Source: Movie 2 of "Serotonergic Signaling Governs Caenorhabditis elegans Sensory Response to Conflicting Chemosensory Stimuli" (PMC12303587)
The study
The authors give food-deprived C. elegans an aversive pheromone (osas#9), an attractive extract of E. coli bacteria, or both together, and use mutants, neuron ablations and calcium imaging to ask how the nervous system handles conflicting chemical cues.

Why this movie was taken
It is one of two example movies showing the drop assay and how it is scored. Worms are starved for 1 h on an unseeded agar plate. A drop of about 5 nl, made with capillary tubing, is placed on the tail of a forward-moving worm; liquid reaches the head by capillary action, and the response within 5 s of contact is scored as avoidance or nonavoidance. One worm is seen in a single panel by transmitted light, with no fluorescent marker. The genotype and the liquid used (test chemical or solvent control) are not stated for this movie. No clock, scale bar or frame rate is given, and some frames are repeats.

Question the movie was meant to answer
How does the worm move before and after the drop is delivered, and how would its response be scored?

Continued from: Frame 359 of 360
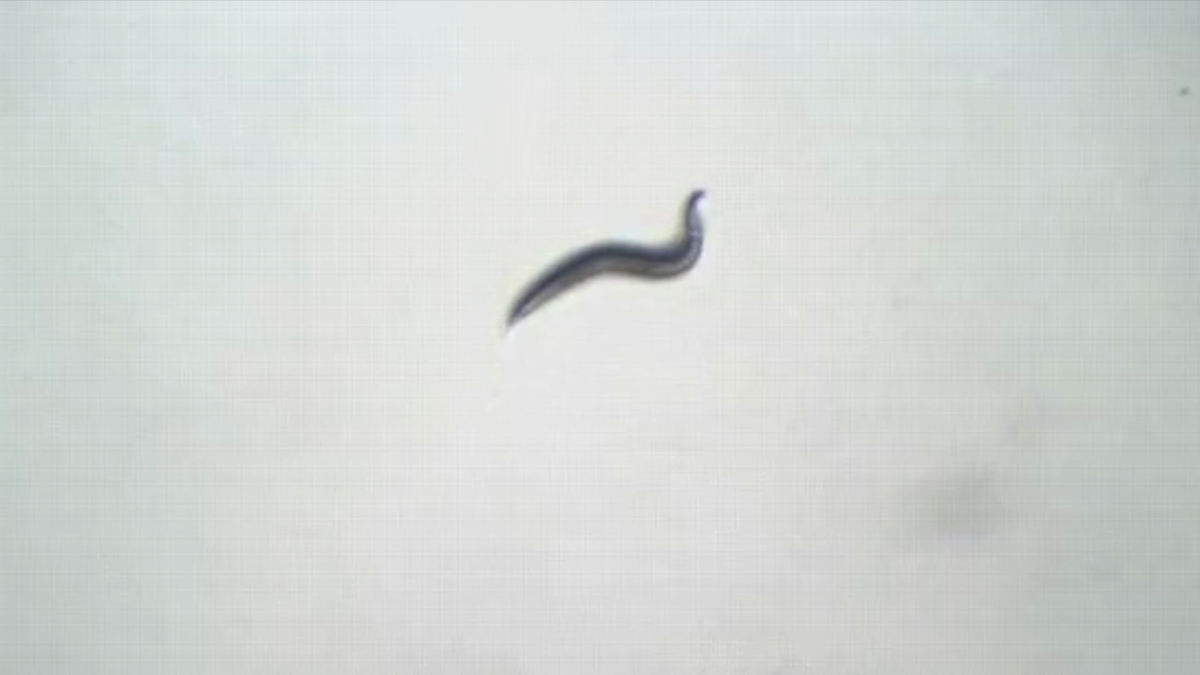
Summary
A crawling worm bends by alternating dorsal and ventral muscle contraction. In other work, B-type motor neurons carry the wave from head to tail for forward movement, while AVA and A-type neurons reverse it. Chemosensory neurons that open at the nose (amphid) and tail (phasmid) can bias that choice.

Here the worm starts in a crawling S shape. The shifts in frames 1–3 are plate movement. It crawls slowly forward by frames 24–40, then nearly pauses while its head swings (about frames 40–50). It resumes by frame 58, before the capillary reaches it, and speeds up through a touch or near-touch (frame 71) and delivery of the drop (frame 91). Liquid spreads along the neck and head by frame 91 and is very probably at the nose by about frame 96. The nose then advances and the body straightens (frame 109), followed by a longer near-pause by frame 158. The head arches by frame 205, and by frame 244 bends again pass tailward as the body advances. This continues through one full head-bending cycle by frame 294 to the end at frame 359. The backward shift at frame 296 was the plate moving. No worm-driven reversal or omega turn was seen.

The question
The movie answers the question largely. Before the drop, the worm moves slowly forward with head swings and a near-pause, then speeds up as the capillary arrives (frames 24–71). After probable nose wetting (by frame 96), it reaches forward (frame 109), nearly pauses (frame 158), then resumes head-to-tail undulation (frames 244–359). It never visibly backs up, and its body axis turns by only about 30°, so the likely score is nonavoidance. In earlier work with this assay, avoidance meant a reversal of at least half a head swing followed by a turn of at least 90° (PMC6639374). The companion example movie shows what that looks like: after wetting, that worm backs away tail first over more than a body length.

Three limits remain. Nose contact is inferred from the spreading film. Without a frame rate, and with repeated frames, the 5 s window cannot be placed, although the absence of reversal through the end of the movie supports the score wherever it falls. Because the liquid and genotype are unstated, nonavoidance could reflect solvent, an attractive or tolerated cue, or failed detection.

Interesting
1. The worm nearly pauses after wetting (by frame 158) without reversing. Forward drive may fall without AVA taking over, perhaps as sensory input is weighed. Confidence is low: it also nearly paused before delivery, and the worm in the companion movie pauses after wetting too, before it reverses, so a pause does not predict the outcome and may partly come from the liquid itself. Comparing pause rates between solvent and cue, with AVB and AVA calcium imaging, would test this.

2. The worm speeds up from frame 58 to frame 91, as the capillary approaches, touches or nearly touches the tail, and delivers the drop. Spontaneous recovery from the pause, PLM-type posterior touch and phasmid input could each contribute; the rise starts before contact, so touch is not the whole cause. Confidence is moderate for the speed-up, with frame timing unknown, and low for its origin. Mock delivery with an empty capillary, and touch-receptor mutants, would separate these. Earlier, one head tilt at frame 40 disappears without becoming a body wave (frame 53), so head motor circuits may also act partly independently of the ventral cord rhythm.

3. The body straightens in the liquid and its bends slip (frames 109–205), then hold their places on the agar better (frames 244–294), though some slip remains and increases by frame 342. Liquid may reduce grip and so change movement independently of its chemistry. Confidence is moderate. Varying solvent volume and agar wetness while measuring slip would test this.

